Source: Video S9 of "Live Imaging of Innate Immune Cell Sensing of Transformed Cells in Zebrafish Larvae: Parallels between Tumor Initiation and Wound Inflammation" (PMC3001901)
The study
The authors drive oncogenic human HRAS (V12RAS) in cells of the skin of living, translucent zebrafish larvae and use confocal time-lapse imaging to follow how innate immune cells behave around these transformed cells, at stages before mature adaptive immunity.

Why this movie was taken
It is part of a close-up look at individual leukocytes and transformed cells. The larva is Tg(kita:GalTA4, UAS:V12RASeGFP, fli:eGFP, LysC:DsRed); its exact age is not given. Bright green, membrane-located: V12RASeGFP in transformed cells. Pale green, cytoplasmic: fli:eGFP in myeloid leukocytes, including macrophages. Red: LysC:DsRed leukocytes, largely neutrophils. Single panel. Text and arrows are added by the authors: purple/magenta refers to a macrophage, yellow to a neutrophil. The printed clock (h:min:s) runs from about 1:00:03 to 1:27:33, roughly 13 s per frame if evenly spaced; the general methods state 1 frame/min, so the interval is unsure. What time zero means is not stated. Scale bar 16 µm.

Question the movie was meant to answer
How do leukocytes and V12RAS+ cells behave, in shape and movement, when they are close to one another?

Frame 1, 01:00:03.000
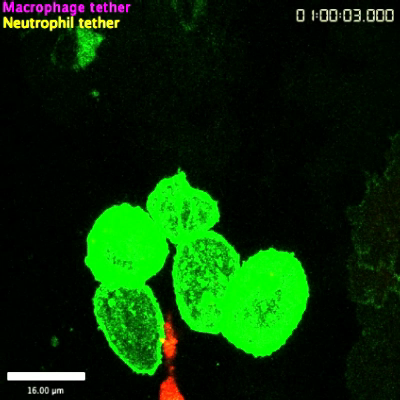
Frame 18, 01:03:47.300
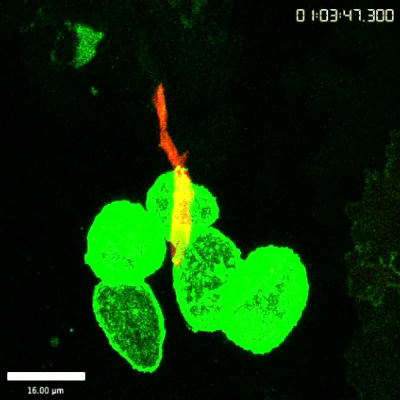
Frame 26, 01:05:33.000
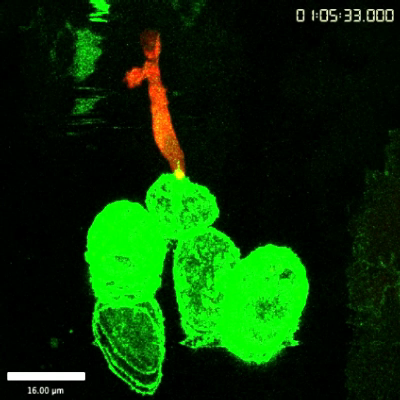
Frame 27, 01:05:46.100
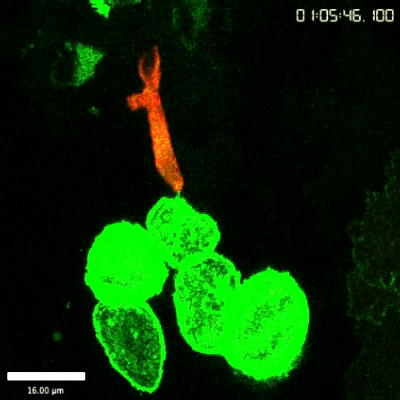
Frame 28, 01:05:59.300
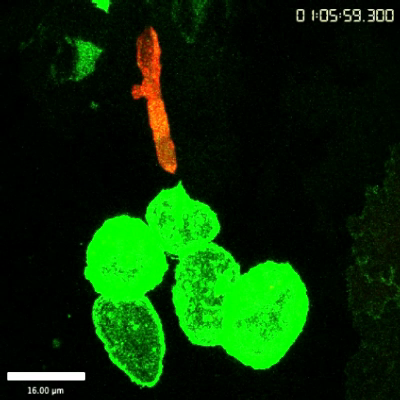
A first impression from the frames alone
Tethers arise where a small protrusion or loop already exists. Seen: the uppermost cell bears a small spike in the first frame. The neutrophil's thread later leaves from that point, and a spike or cone is still there at the end. On the mottled cell, a nub or loop is present at the pole around the time the dim macrophage emerges and the long process forms. When a dim cell crawls along the same margin near the end, no thread forms, and no process is left there by then. Inference: V12RAS cells may have long-lived, adhesion-competent protrusive sites that leukocytes catch, so the transformed cell's surface would decide where tethers form. An earlier, unfilmed leukocyte visit could also have left the first spike.

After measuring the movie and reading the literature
One tether starts at an old spike
A neutrophil drew a thin thread out of a small spike that was already on a RAS-expressing skin cell, but this held for only 1 of 5 threads or thread-like processes seen in two films, so an existing spike is not needed.

The test that the idea needs, many tethers scored against spikes mapped beforehand and with controls, cannot be run here. The small count available goes against it: a spike was there first in 1 of the 2 tethers the authors mark, and in 1 of 5 thread-like processes over S9 and S8.

The one positive case is the apex of the top cell. A cone 2.7-3.1 µm high is present from the first frame, before the neutrophil reaches it. The neutrophil crosses that point, leaves, and a green thread is first seen from the cone's tip in frame 29. On a registered outline the spike before, the thread's root and the spike afterwards agree within about 3 pixels, 0.6 µm. The spike stays to the end, about as high as at the start though narrower.

At the pole of the mottled cell a nub is visible only in about frames 21-24, and the margin is smooth in 25-30. The loop comes up in 31-33 as the dim macrophage emerges, and the process follows at 35-36. The loop is contemporary with the leukocyte, not older.

Two processes were not listed. One grows from the corner between the mottled and right cells in frames 50-65, out of a smooth margin, with no leukocyte visible beside it. Another stands on the left cell at frame 107, after bumps travel round its edge and a faint cell passes. In Video S8 a thread emerges in frame 33 from a margin that was smooth in the frame before, where a neutrophil had lain across the edge until about frame 29. In the same film a spike touched by a neutrophil in frame 8 disappears without a thread.

The late 'no spike, no thread' contrast has little weight: the dim cell is visible only in the last five frames or so.

The simplest account is that threads mostly start where a leukocyte last held or squeezed the cell (seen nearby beforehand in 4 of 5), with some extension by the transformed cell itself; the junction process is the exception. Adhesion and pulling are inferred. At the apex, path and spike coincide, so one event cannot say which decided the place, and the spike may be an old stump or a fixed corner.

The paper reports tethers and mutual protrusions but, in Figure 5 and the passages searched, not where tethers begin. Leukocytes pulling threads from preformed protrusions are known in zebrafish skin: macrophages pull airinemes from blebs on xanthoblasts. What is left as new is one neutrophil tether at a standing spike.

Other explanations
1. The first reader's: long-lived adhesive spikes on the transformed cell decide where tethers form. As a general rule, about 0.07; for the apex alone, about 0.25. For: same place within about 0.6 µm, and by eye the apex was the only obvious spike on that cell's free outer margin. Against: 1 of 5 processes; path and spike coincide; in S8 a spike at the lower right of the cell in frames 5-10, touched by a neutrophil in frame 8, shrank to 0-1 px by frames 11-12 with no thread, so 1 of 1 touched spikes there gave none. 
2. The first spike is the stump of an earlier tether. About 0.35 for the apex (can be true together with the best explanation). For: after the filmed tether shrinks, a spike of like height remains, frames 103-130. Against: no earlier visit is filmed, and 3 of 3 other S9 processes fell to about 0.2-0.3 µm by the end, so stumps are not generally kept; the later spike is also narrower than the first cone. 
3. A fixed anatomical corner (meeting of two lobes or attachment to neighbouring tissue) with no immune role. About 0.3 for the spike. For: constancy of place. Against: the fine tip flickers between one and two points. 
4. Autonomous filopodia of the RAS cell. About 0.25 for the junction and S8 threads. For: growth without a visible leukocyte. S8 also shows short spikes in frames 3-10 before any neutrophil crosses that cell, although leukocytes are near. 
5. Projection, saturation or registration artefact. Under 0.05: the spike is stable over dozens of frames outside the jumps.

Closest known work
Nearest: PMC7479939 (opened, passages): airinemes; zebrafish skin macrophages recognise pre-formed bleb-like bulges on xanthoblasts, pull them, and a filament trails. Same: a leukocyte draws a thread from a protrusion already there. Differs: pigment cells without RAS, macrophages rather than a neutrophil, blebs with vesicles rather than a spike. Left as new: a single neutrophil tether at a standing spike on a V12RAS cell. 
PMC12491826 (opened, passages): CD44 in the adhesion of macrophages to those blebs; same likeness and differences. 
PMC3001901 (source, opened): tethers and mutual protrusions, same film; no statement found on where the base lies beforehand. 
PMC8230032 (opened, passages): neutrophil tethers arise by extension of microvilli under force; composite tethers can come from both cells. Differs: rolling under flow, mostly the leukocyte's own membrane. 
PMC7226149 (opened, 'tether' and 'contact' searched) and PMC3398414 (opened; no match for tether, protrusion or contact): no result on tether sites found. 
PMC4221567: search listing only, not opened.

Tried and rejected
Automatic thin-protrusion map with a small opening radius under-measured the broad apex cone (0.2-0.8 µm) and did not list it among persistent sites in frames 1-11, a result against the 'persistent spike' reading until replaced by height above the shoulders. Persistent signals at contour 30-36 and 900-906 lie on the dim lower-left cell, where the mask is poor; not used, and not excluded as real spikes without threads. Heights while the red cell or thread crosses the crop are not used. The junction measure is contaminated by the pole thread in frames 36-80, so its start was read by eye. The S8 detector lost the thread in frame 36 although it is visible. No chance estimate for spike and exit coinciding: one event, and the path is not independent of cell shape. Scoring against leukocyte-free or eGFP-only controls could not be run.

